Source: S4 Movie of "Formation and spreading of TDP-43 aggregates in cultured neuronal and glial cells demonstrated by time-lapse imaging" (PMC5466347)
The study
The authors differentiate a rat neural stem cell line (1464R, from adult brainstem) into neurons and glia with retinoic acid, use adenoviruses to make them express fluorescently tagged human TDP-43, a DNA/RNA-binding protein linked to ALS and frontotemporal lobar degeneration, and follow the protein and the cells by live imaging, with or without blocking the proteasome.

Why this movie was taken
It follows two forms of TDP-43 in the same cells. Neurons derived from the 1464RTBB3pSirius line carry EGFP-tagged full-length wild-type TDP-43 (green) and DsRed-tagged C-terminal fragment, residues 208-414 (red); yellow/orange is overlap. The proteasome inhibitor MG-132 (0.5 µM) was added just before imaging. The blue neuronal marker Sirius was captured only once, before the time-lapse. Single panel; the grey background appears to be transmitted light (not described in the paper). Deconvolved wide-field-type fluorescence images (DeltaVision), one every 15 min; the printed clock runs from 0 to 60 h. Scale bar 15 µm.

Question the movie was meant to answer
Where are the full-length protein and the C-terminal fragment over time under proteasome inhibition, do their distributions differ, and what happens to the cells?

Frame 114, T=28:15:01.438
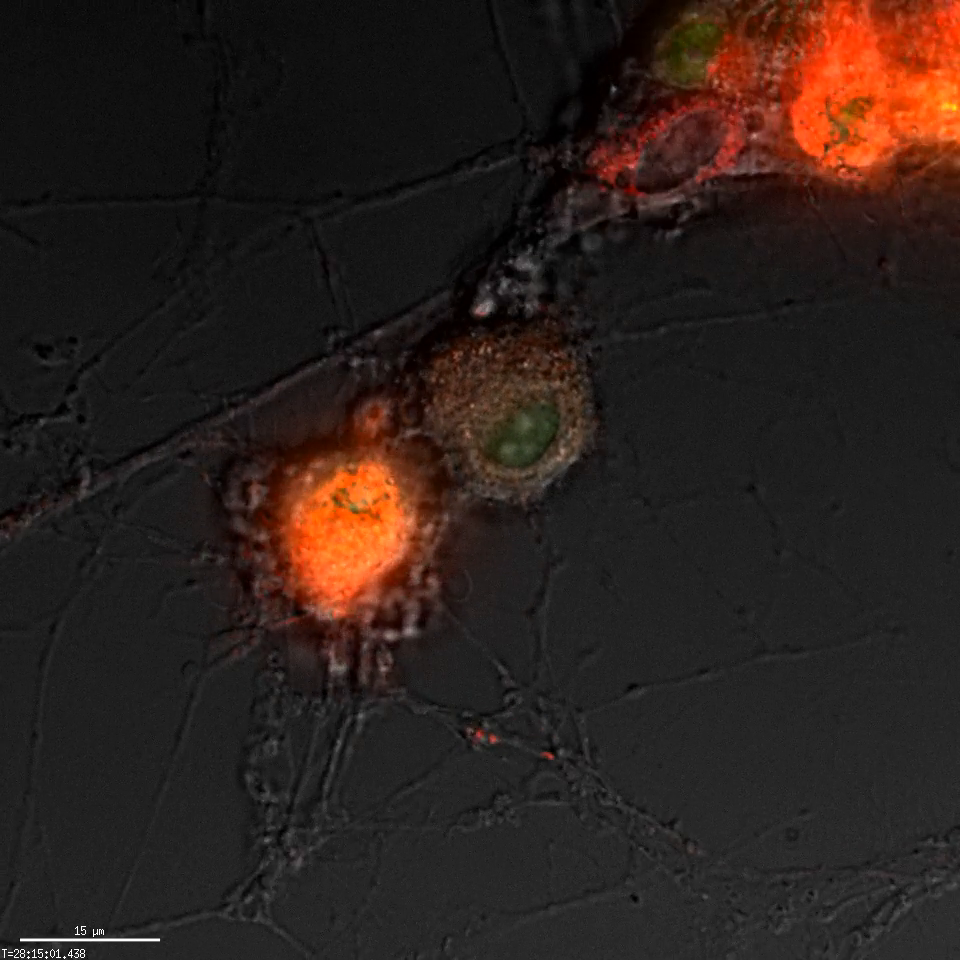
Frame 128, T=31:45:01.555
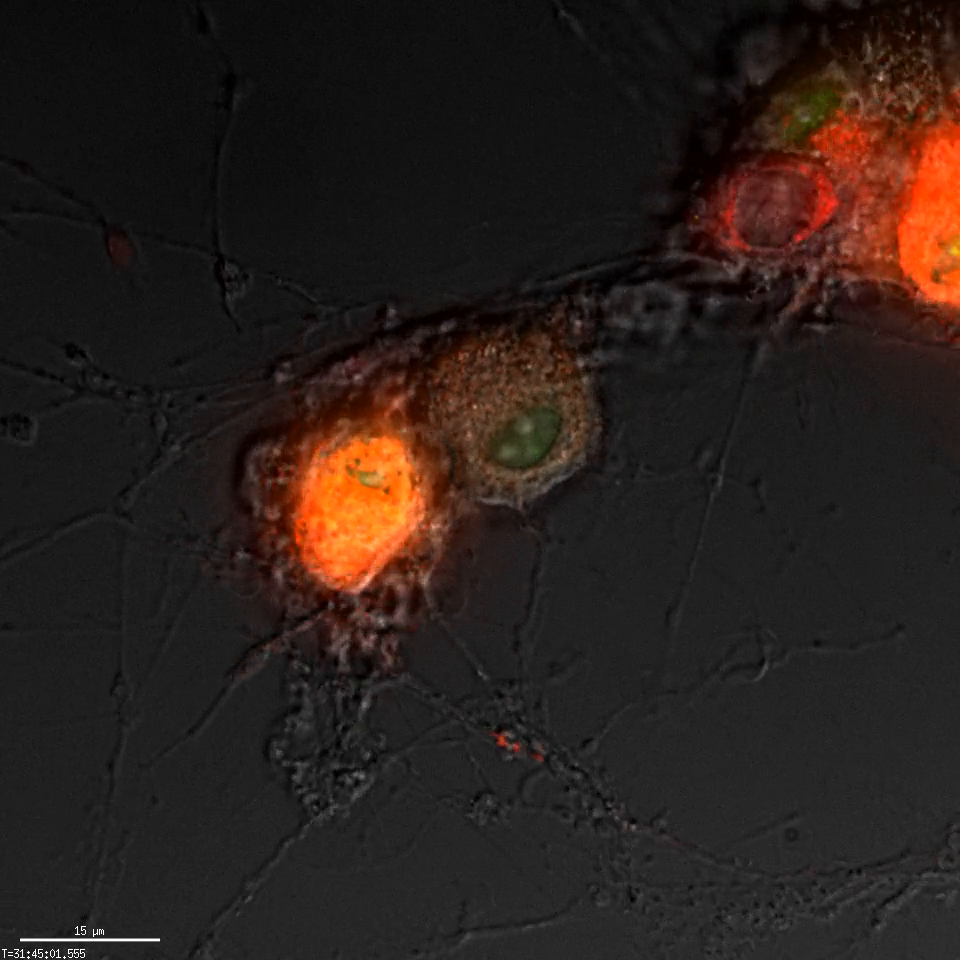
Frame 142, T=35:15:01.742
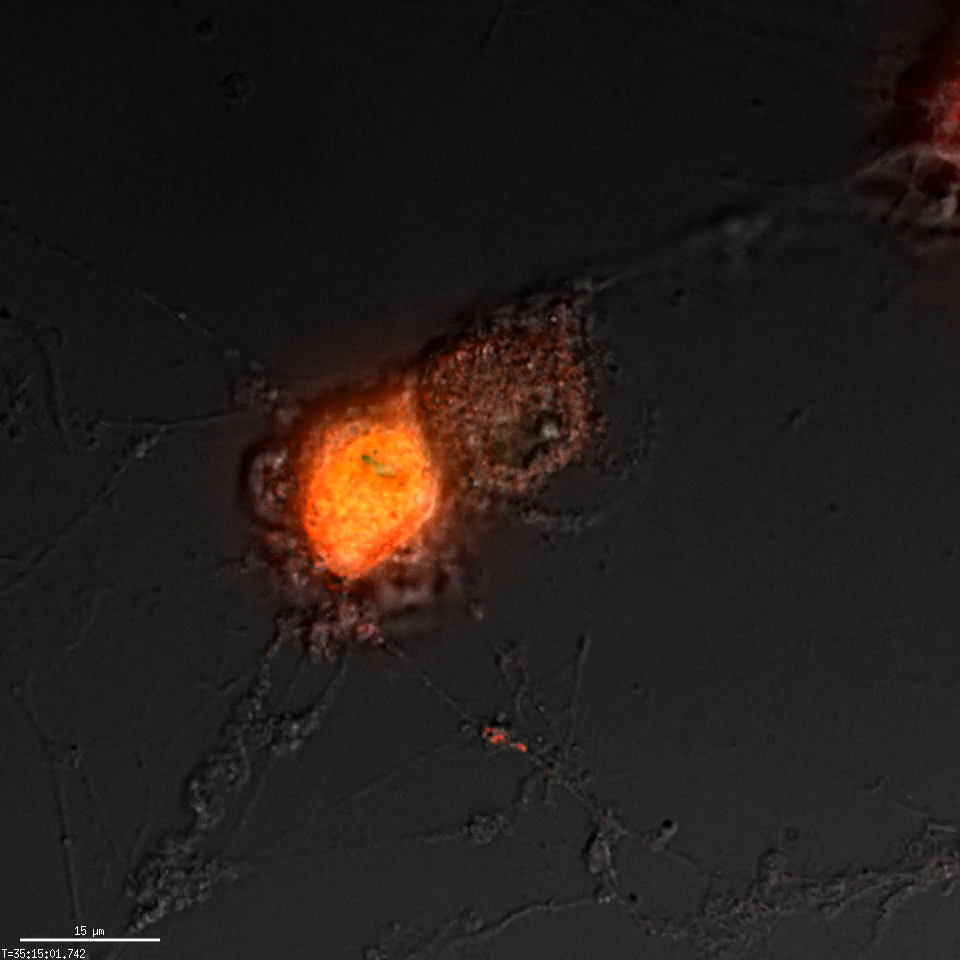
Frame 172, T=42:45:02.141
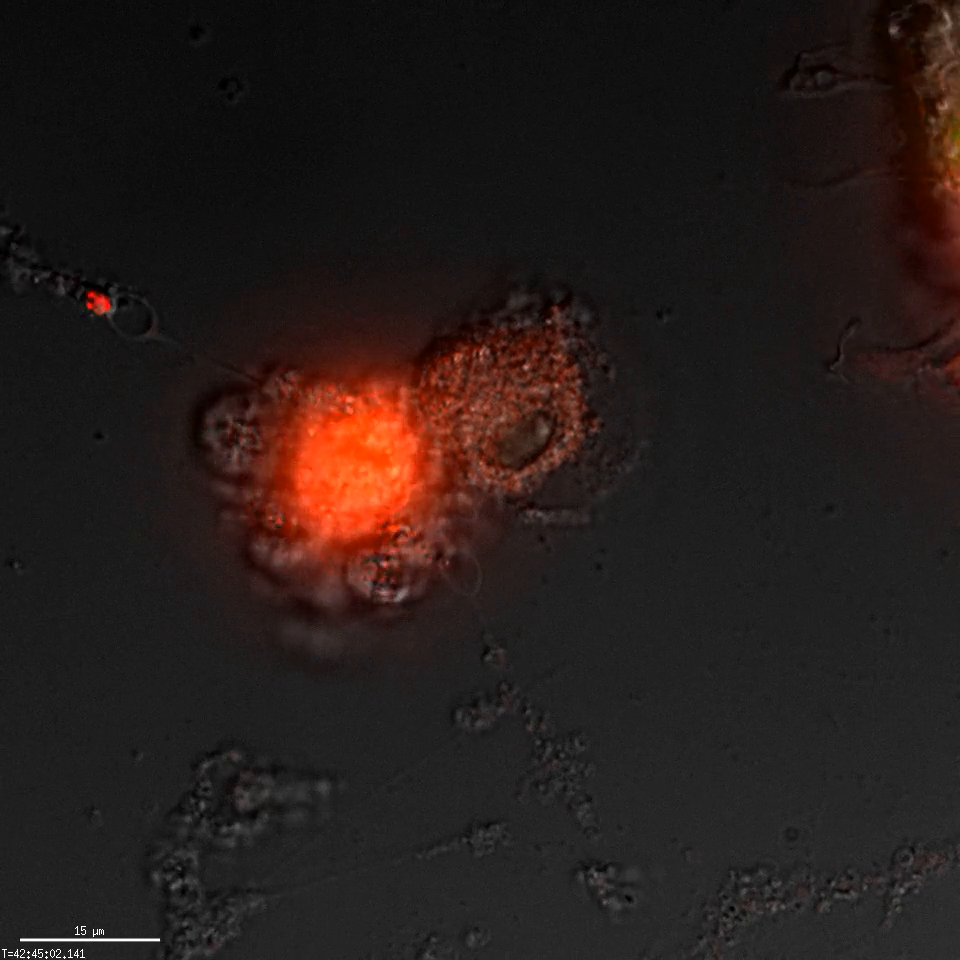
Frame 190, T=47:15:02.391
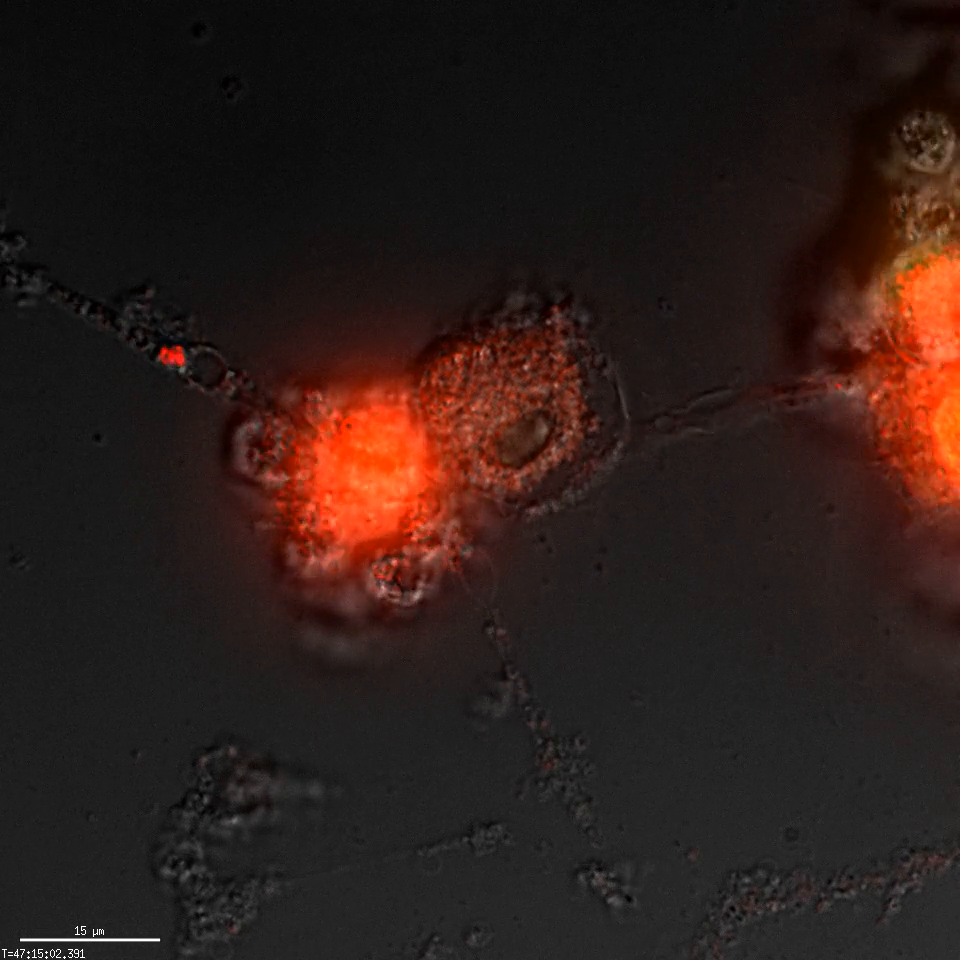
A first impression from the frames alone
Both dying cells abruptly lose full-length TDP-43 but keep the C-terminal fragment. Seen: the neighbour's nuclear EGFP disappears as its membrane bulges and collapses. The neuron, strongly overlapping at frame 158, is almost purely DsRed by frame 165, and DsRed stays in both bodies. Earlier notes put the neuron's step at over a third of its EGFP within half an hour. The neuron's EGFP had risen until shortly before death, so its strong overlap with fragment looked like co-aggregation. Inference: much of the overlapping full-length protein was soluble and leaked out, while the fragment was insoluble or organelle-bound. Overlap in a live cell may therefore overstate co-aggregation. EGFP is also more acid-sensitive than DsRed, and DsRed is a tetramer, so the tags could contribute.

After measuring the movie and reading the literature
Dying neurons lose full-length TDP-43, keep the fragment
In three dying cells (two here, one with the colours swapped), much of the full-length form of the ALS protein TDP-43 disappears within about half an hour while the short fragment stays in the corpse, as the authors already reported.

What could not be tested comes first: there is no membrane dye and no measure of solubility before death, so rupture and leakage are inferred.

Seen: two neighbouring cells carry green full-length TDP-43 and a red C-terminal fragment, and in both (2 of 2) green falls abruptly and red stays. In the loaded neuron summed green is flat to frame 158 and falls 34% by frame 160. A slower dimming of its centre over 153-158 is rounding or defocus, since the sum hardly changes. Its red is clipped, so I used the unclipped surrounding ring: red rises while green-to-red falls from 0.192 to 0.139. Visible green remains, so 'almost purely DsRed' is too strong. In the neighbour, nuclear green first declines by about a third while the membrane bulges, then drops from 17.6 to 10.2 in the interval in which the bulge collapses. The loss is therefore partly gradual.

The best explanation is escape of soluble full-length protein at membrane rupture. The neuron's transmitted-light texture also changes at frame 159, though this sign is not specific. With colours swapped in S6 (1 of 1 cell), DsRed-tagged full-length protein leaves the nucleus, gradually over frames 103-107 and then sharply at 107-109, while EGFP-tagged fragment stays. Free EGFP falls at death in 2 of 2 measured cells (S2, S3), and EGFP remains bright in one S5 corpse. Acid quenching of EGFP or DsRed tetramerisation is therefore unlikely to be the main cause. Survivors in S1, without inhibitor, keep both signals (by eye).

The reader's extension, that live overlap overstates co-aggregation, is not established. In S4 nucleus and cytoplasm are superimposed, so the lost pool may be nuclear. In S6 most of the released protein was nuclear; the little over the aggregate halved at rupture but had largely returned an hour later and kept rising, possibly as corpse autofluorescence.

The finding is in the source paper. Its text says that after collapse the aggregates became weakly EGFP-positive and stayed DsRed-positive, reads this as the fragment being more insoluble, and adds tag controls. Fig 5a shows these very cells and S4 Fig b the swap; Fig 4 does not separate the two forms. Elsewhere, FRAP shows the same contrast in mobility (PMC9171420). Only the timing and the sizes of the drops are left as new, in three cells. Low interest.

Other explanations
(1) Acid quenching of EGFP, about 5% as main cause: against it, DsRed-WT is lost while EGFP-CTF persists in S6 (1 cell), and EGFP persists in the S5 corpse (1 cell). pH itself was not tested. (2) DsRed tetramerisation making the red partner insoluble, about 5%: against it, DsRed-WT leaves the nucleus in S6; it may still add to red retention in S4. (3) Focus, exposure or display artefact, about 4%: explains frames 153-158 but not 158-160, when the neighbour and background do not change; some focus change of the neuron alone at 159 is possible, but no recovery follows. (4) Degradation, dilution or slow leak before rupture, about 6%: does not suit a 15-30 min step under proteasome blockade, but the neighbour's pre-collapse fall from 27 to 17.6, and S6's fall in nuclear red from 184 to 106 in frames 103-107, are real and count against a purely abrupt loss at rupture. (5) Red autofluorescence of corpses inflating retention: a contributor, not a cause of the green step; S6 corpse red climbs 5.1 to 10.3e5, and Methods mention death-related red autofluorescence.

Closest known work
Nearest: PMC5466347 (source, opened): same cells, same loss, same reading, tag swap included; left as new are only the timing and sizes of the drops. PMC3013128 (opened): TDP-43 fragments co-aggregate with full-length tdTomato-TDP-43 by colocalisation, with reduced nuclear TDP-43; no release at death. PMC9171420 (opened): FRAP in neurons, full-length GFP-TDP-43 mobile (0.80 recovery), TDP-25 in inclusions much less (0.21); same contrast, different method, not co-expressed in one cell. PMC7474079 (abstract only): GFP is lost when cell integrity is disrupted.

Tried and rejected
Tracking the neighbour's nucleus by greenness jumped at frame 137, so a fixed region was used. Soma red rejected because clipped; the unclipped ring was used. Central green fall at 153-158 rejected as loss. S6 red was corrected for EGFP display bleed (k about 0.19 from EGFP-only S5). Frame-to-frame transmitted-light correlation tried as a rupture marker: lowest of 148-163 at 159, but not specific. Literature searches found no closer death-time leakage assay.

